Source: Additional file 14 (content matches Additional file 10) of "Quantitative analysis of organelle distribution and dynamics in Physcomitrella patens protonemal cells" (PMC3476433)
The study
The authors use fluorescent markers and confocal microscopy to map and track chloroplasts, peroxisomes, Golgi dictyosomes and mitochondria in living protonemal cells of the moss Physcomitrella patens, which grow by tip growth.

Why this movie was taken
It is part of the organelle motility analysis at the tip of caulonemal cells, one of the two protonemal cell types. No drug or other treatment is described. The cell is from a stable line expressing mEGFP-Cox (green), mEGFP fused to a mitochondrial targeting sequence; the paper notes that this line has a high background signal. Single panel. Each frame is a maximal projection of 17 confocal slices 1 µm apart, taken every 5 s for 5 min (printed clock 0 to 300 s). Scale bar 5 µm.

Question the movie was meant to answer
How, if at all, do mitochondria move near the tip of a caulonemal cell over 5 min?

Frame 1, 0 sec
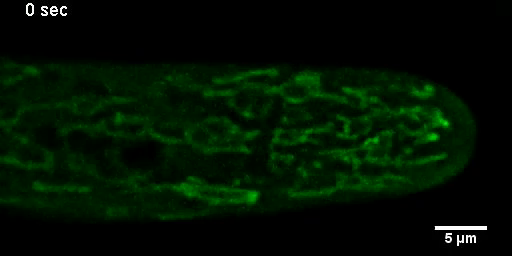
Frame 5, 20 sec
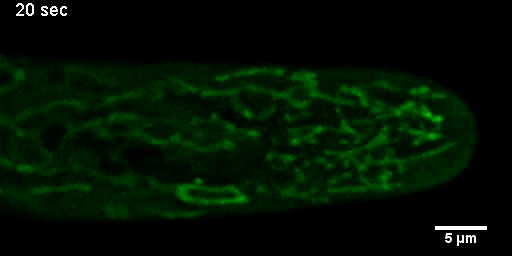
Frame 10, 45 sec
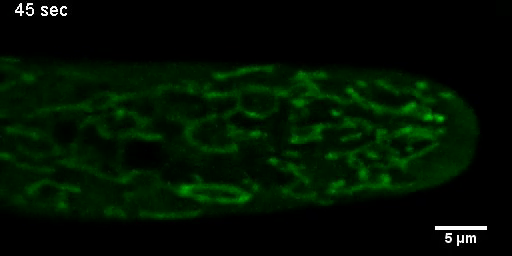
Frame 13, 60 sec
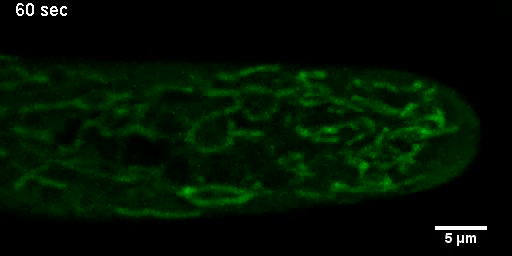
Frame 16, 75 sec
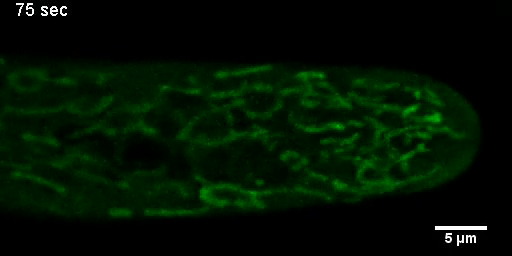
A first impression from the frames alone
Wall-side mitochondria keep the rear end pinned and vary only the tip-facing end. Seen: the rod opposite the looped mitochondrion keeps its rear end at nearly the same place from 0 to about 185 s, while its tipward end varies by 1-2 µm. It then releases and slides forward by 205 s. On the other flank, the wall thread's rear end stays nearly fixed from about 135 to 300 s, while its length goes from about 6 µm to nearly 10 µm and back to about 6 µm. The notes described single stretches. The shared polarity on both flanks, lasting minutes, is the extra point. Inference: a cortical anchor at the rear end with intermittent pulling or polymer push at the leading end would produce this, and so would polarised tracks with plus ends toward the tip. The stretch may be real length change or sliding overlap of two mitochondria.

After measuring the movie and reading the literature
Rear-pinned wall mitochondria: brief episodes, not a rule
In one growing moss cell, two of four mitochondria traced along the wall each kept their rear end nearly still for about two to three minutes while the front end moved, but none did so for the whole movie and the other two moved at both ends, so there is no sign of a general rear anchor.

The claim is that mitochondria along both walls of a growing moss cell keep the rear end pinned and vary only the end facing the tip. The causal part cannot be tested here: no cortex, ER or cytoskeleton label, no drug movie, and no second mitochondria movie.

The pattern appears as a temporary window in two of four usable wall objects, in one cell, and lasts throughout in none. On the upper wall, rod A holds its rear within 0.15 µm (sd) from 0 to 185 s while its front varies by 0.71 µm, mainly through slow drift and one backward step of about 1.5 µm. On the lower wall, the thread's rear is steady from 135 to 245 s (about 0.3 against 1.2 µm at the front) as it lengthens to 8-10 µm and shortens. A synthetic pinned rod confirms that the edge tracer sees such asymmetry, though a cruder threshold tracker showed it poorly for rod A.

Other measurements break the rule. At 180-205 s rod A's rear moves about 1.5 µm forward, and over five minutes its ends vary equally (0.70, 0.69 µm). The ring beside the thread moves its rear 4.4 µm and has the opposite bias (1.58 rear, 1.26 front). Rod B mainly translates, its ends correlating at 0.97. Some results lean the claimed way: rod B's front is slightly more variable than its rear, and front steps are larger on the lower wall. A weak front bias in this cell is therefore possible.

What the thread is remains open. At its longest it looks like a chain of segments, suggesting separate pieces; yet signal in a fixed band did not rise as it lengthened, which favours stretching, and fell as it shortened. Rod A opens into a flattened ring and shortens without clear signal loss, which fits refolding or tilt. Wrapping around a chloroplast is inference; chloroplasts were not imaged in this movie, though Figure 4 shows threads among them.

The source paper tracks centres of mass and finds motion mainly around the same position; it does not treat the ends. The nearest known work I opened shows elongated Arabidopsis mitochondria stretching with the ER mesh. What is left is two short episodes in one cell, best read as ordinary jostling and reshaping with temporary holds.

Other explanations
1. Cortical rear anchor with tipward pull or polymer push, as a shared polarity: about 8%. For: the two windows, rod B's small bias. Against: rod A's release, the ring's opposite bias, equal 300 s spread in rod A. Mechanism untested.
2. Bottom thread as separate pieces sliding: about 45% for that object. For: bright and dim segments with separate end spots near 215-225 s. Against: signal in a fixed band did not rise during lengthening (14008 at mean 7.0 µm, 12933 at 9.0 µm), which speaks against a new piece entering or stacked pieces un-stacking.
3. Bottom thread as one mitochondrion stretching or beading, possibly by ER: about 40%. For: that near-constant signal; the behaviour known in Arabidopsis (PMC4585081). Against: later shortening comes with signal loss (9589, then 4073), so material leaves the band or dims; length and signal correlate positively (0.41). The band also contains neighbours and the data are a maximum projection, so this test is weak.
4. Projection or tilt: probable contributor to rod A's length, not separable.
5. Stage drift, frozen frames or bleaching: under 5%.

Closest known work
Nearest: PMC4585081 (opened in passages). Elongated Arabidopsis mitochondria stretch, thin, bead and snap back as the surrounding ER mesh rearranges. Same: stretching, rings and beads in elongated plant mitochondria. Different: not a moss tip cell, no front-versus-rear comparison in the passages read.
PMC7935954 (opened in passages): Arabidopsis mitochondria wiggle while associated with chloroplasts, independent of F-actin. Same: low-persistence motion. Different: whole-organelle tracks, mesophyll.
PMC6013701 (opened in passages): front and rear tips of rod mitochondria tracked separately in Xenopus melanophores; retrograde ones retract because the rear is faster. Same: end-resolved measurement. Different: animal cell, opposite asymmetry.
PMC5815851 (not opened; abstract): chloroplast stromules extend along microtubules with actin anchor points; an analogue only.
PMC3476433 (source, opened): same cells, centre of mass only.
Left as new: two transient rear-still episodes in one moss cell. I found none described in my searches (8 used), which were not exhaustive.

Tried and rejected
Threshold end-tracking of rods A and B: noisy because internal gaps and neighbour contact shift the ends; its weaker result for rod A is reported. Edge tracing in a check stuck on the thread's front and jumped on object C (rear 0.71, front 0.86 µm, not trusted); both dropped, together with the thread signal sum based on that trace. The thread was re-measured with four thresholds and its signal in a fixed band. The ring was first judged by eye, then traced. The other movies gave no usable repeat.

